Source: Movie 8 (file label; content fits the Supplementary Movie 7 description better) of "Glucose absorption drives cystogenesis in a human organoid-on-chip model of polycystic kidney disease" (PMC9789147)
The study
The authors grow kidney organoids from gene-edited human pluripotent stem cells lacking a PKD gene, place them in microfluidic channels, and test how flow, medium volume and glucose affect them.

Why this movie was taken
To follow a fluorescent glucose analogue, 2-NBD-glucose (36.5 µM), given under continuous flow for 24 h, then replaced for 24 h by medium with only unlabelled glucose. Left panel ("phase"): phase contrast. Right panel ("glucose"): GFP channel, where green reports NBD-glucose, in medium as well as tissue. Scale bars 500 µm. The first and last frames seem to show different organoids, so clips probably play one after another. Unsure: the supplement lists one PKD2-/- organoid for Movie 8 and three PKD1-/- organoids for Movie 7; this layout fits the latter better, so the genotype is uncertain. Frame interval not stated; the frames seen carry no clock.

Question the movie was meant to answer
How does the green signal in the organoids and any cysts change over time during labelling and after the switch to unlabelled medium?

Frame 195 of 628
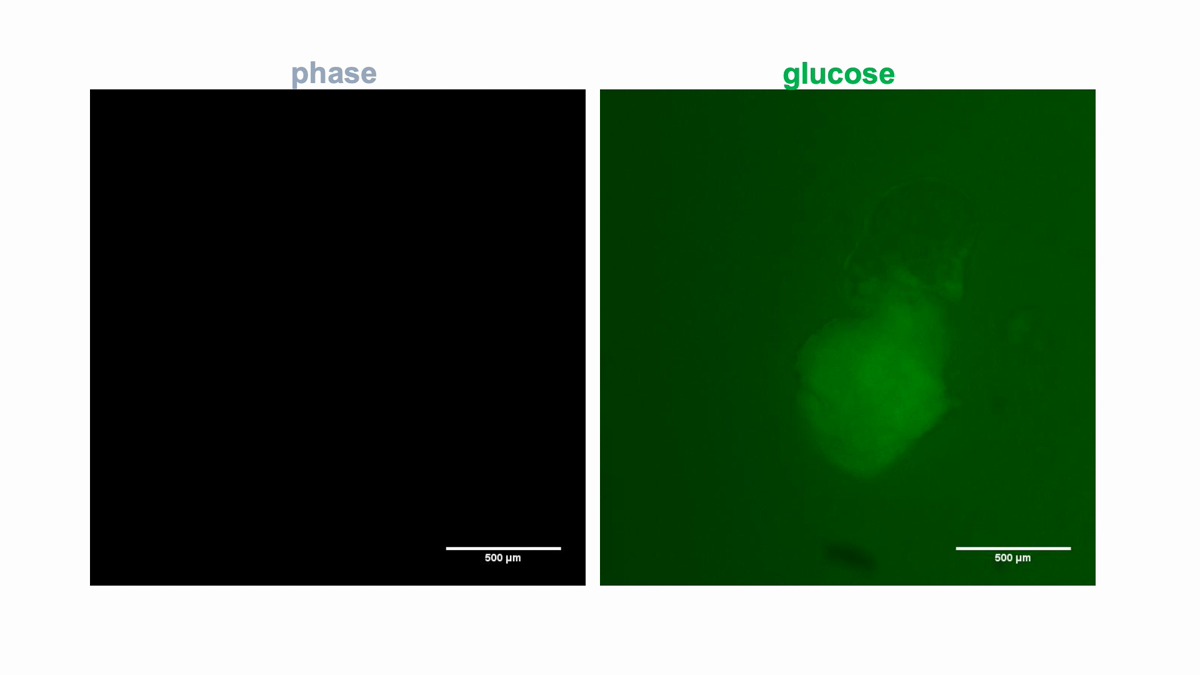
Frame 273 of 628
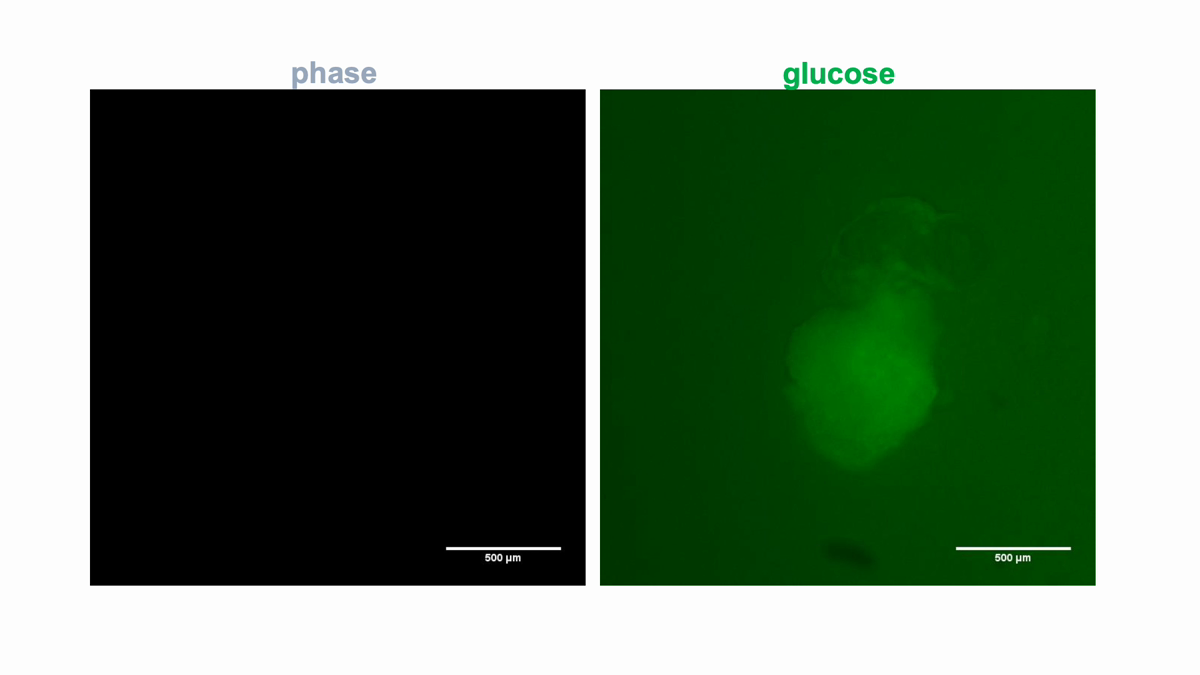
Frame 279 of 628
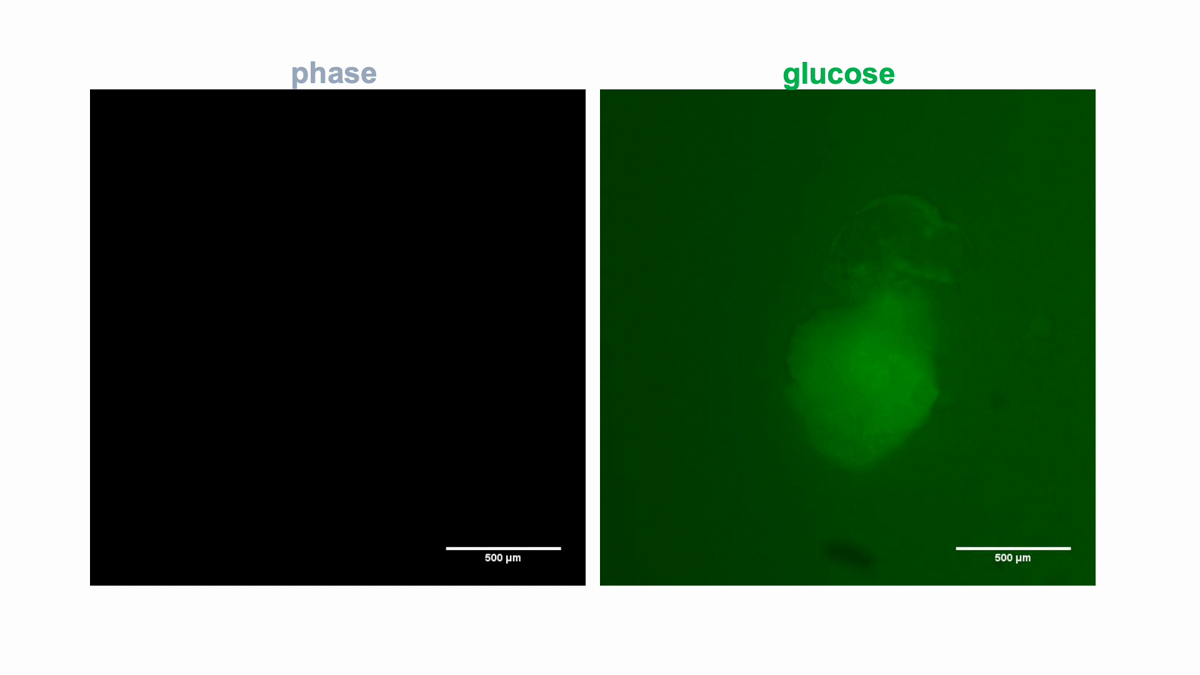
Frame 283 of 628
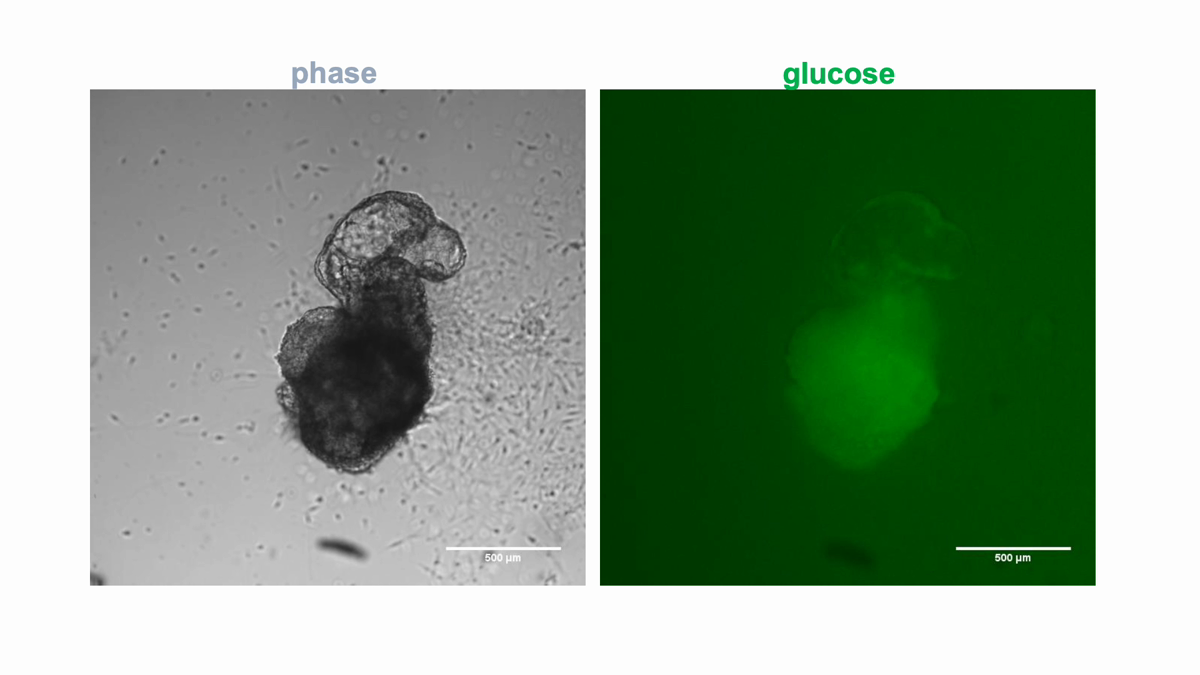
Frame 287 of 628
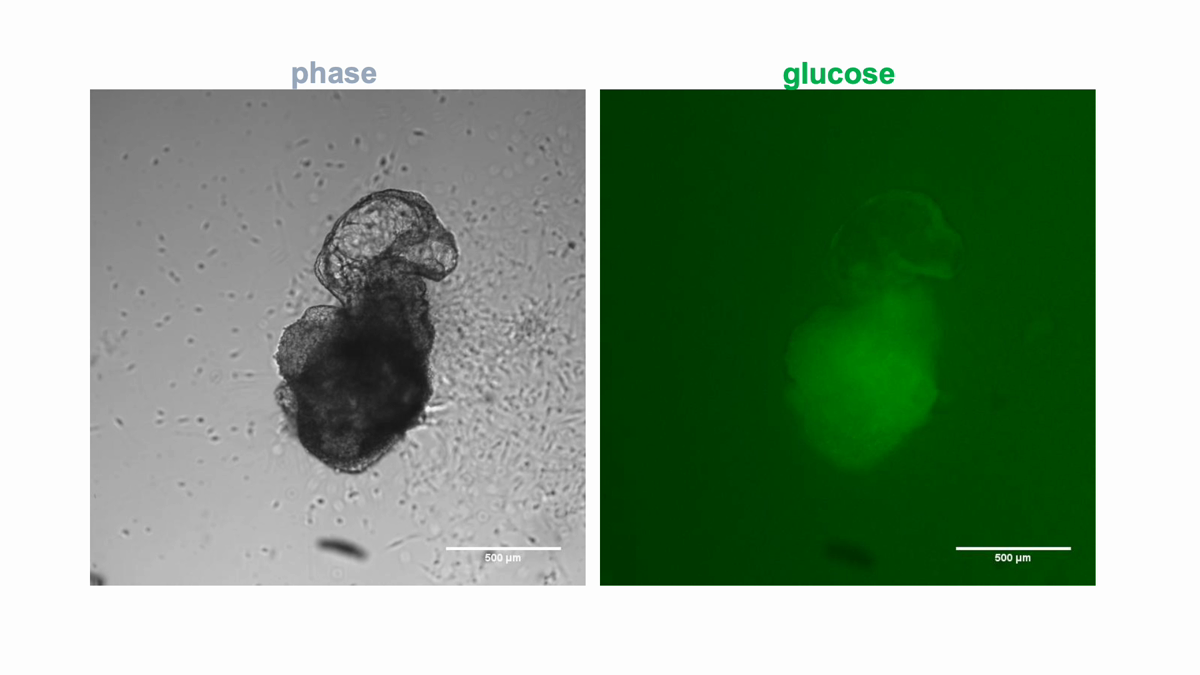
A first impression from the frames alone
The cyst fills slowly and empties abruptly in repeated cycles, and late drops occur far below its maximum size. Seen: the lobe inflates gradually, then loses area in sudden steps. There are peaks near frames 357 and 482, a large loss over 483-495, and smaller single-step drops near 525, 543, 559 and 589. The drops around 525-571 begin from a small, folded, two-bulged lobe, not from the taut dome of frame 482. Known: a lumen filled by osmotic inflow can burst and reseal, as in Hydra spheroids. Inference: if leaks cause the drops, they are not set by overall size alone. A persistent weak site, local tension in one bulge, or a wall weakened by earlier leaks would fit. PKD cysts are usually treated as growing steadily, so a pulsatile cyst that vents itself would change how growth rates and drug effects are read from sparse time points. Tilting of the floppy lobe changes its projected area and is the main rival explanation.

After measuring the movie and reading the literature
Kidney cyst fills slowly, empties suddenly, repeatedly
In one lab-grown kidney organoid a thin-walled cyst filled slowly and shrank suddenly eight times in about a day, six of them before reaching 85% of its largest size; the paper already reports this breath-like cycling and suggests rupture, but ties it to full inflation.

What cannot be tested comes first. No 3D volume, luminal dye, visible hole or stopped-flow record exists here, so a leak is inferred. The one test of local tension that could be run was negative: at the start of a drop the outline is no smoother or rounder than at other times.

What is seen is a clear saw-tooth. In 80 unique time points during washout, one cyst gains area at nearly every step and loses it in eight episodes of 7-43%. The weakest, at 421-425, is marginal. Five of eight take a single step. The body neither moves nor changes in the same way, so drift and splicing explain little.

Tilting of the lobe is possible in part, since only projected area is available. In 8 of 8 drops, though, both axes shorten and the wall darkens as if crumpled. The dark core of the body gains nothing comparable in any of the eight. The whole-body outline did gain 1055 px at 585-589, but its lawn-free half did not, so fluid passing into the body is unlikely but not excluded in depth.

The claim about size holds as a count: 6 of 8 drops start at 65-80% of maximum area, 2 of 8 near maximum. It does not show that size is irrelevant (AUC 0.69, p=0.08). At two of four late drops, 537 and 555, the loss is almost all in a right-hand bulge that looks taut by eye; at the other two it is not. A tense local compartment is thus a suggestion only. One-way weakening of the wall fits poorly, as the lobe refills to its maximum after 589.

Movie 5 repeats the pattern, with a 40% fall in one step, refilling, and a 24% fall from a lower peak after a fibre has appeared across the cyst. Movies 1 and 4 show no sustained drop, and the control organoid is flat. Movie 7 cyst 2 loses size by eye only.

The paper already describes cyclical deflation under flow, proposes rupture and plots it; Figs 1 and 3 and Supplementary Fig. 3 show no cycles. Methods use maximum size because cysts shrank. In Hydra, rupture at a critical stretch, a later change to small frequent oscillations, and rupture at particular foci are published. What remains is small: in one cyst, most drops did not wait for full inflation.

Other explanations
1) Tilt of the floppy lobe: about 10% as main cause. For: projected area only; bulges do reorient around 387-447. Against: one-sided steps, both axes shorten in 8 of 8, wall darkens. But darkening could partly reflect a smaller, edge-rich outline, and gradient texture shows no relation (rho 0.01). 2) Fluid passing into the body: about 10%. Against: no matching gain in dark core or lawn-free left half. For: whole-body outline gained 1055 px at 585-589 (lobe -2890) and 704 at 481-495; the left half (-239, +75) and core (+35, +103) do not, so the gain at 585-589 is probably the neighbouring cell lawn entering the mask on the right. A thick body could hide fluid in depth. 3) Active wall contraction, alone or as trigger: about 15%, not tested at this sampling; argued for Hydra. 4) Flow pulse or bubble: Methods say bubbles destroyed some cysts; none seen in viewed frames, body shift 0.34 px at drops vs 0.32 otherwise; brief pulses not excluded. 5) Focus, drift, splice: about 1%; focus index beyond 0.1 at 2 of 12 falling steps, opposite signs. 6) One-way wall weakening: disfavoured, as the lobe regains its maximum after 589.

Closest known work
PMC9789147 (source, opened): same behaviour, same rupture idea; differs in linking drops to apparent full inflation and plotting 5 h. PMC8664257 (Hydra, opened by passages): rupture at a critical stretch, then a change from large slow to small frequent oscillations; so small frequent drops after large ones are known, there linked to mouth formation. Differs: organism, and here the large swelling returns after 589. PMC11925399 (Hydra, opened by passages): ruptures form at actin foci during contraction, not as random failure after homogeneous inflation. What is left as new: only that, in one PKD organoid cyst, 6 of 8 drops start below 85% of maximum. Searches in checks found no other kidney cyst paper with this pattern.

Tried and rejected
Went against my reading: outline tautness test negative (AUC 0.52-0.54); gradient texture unrelated to drops; size association not excluded (AUC 0.69, p=0.08); loss one-sided in only 2 of 4 late drops; body outline +1055 px at 585-589; no repeat in Movies 1 and 4. The second Movie 5 drop comes after a fibre has appeared across the cyst, so it may be provoked. Methods: first segmentation took in the title and leaked along the top, redone; neck landmark unstable, replaced by body-tracking cut; Movie 5 phase outline lost the cyst, replaced by its dark shadow in green; Movie 4 step of -4.6% at frame 53 reverses next frame, treated as a segmentation slip. Pulse-phase and Movie 7 areas not measured (outline too faint; cysts leave the field).

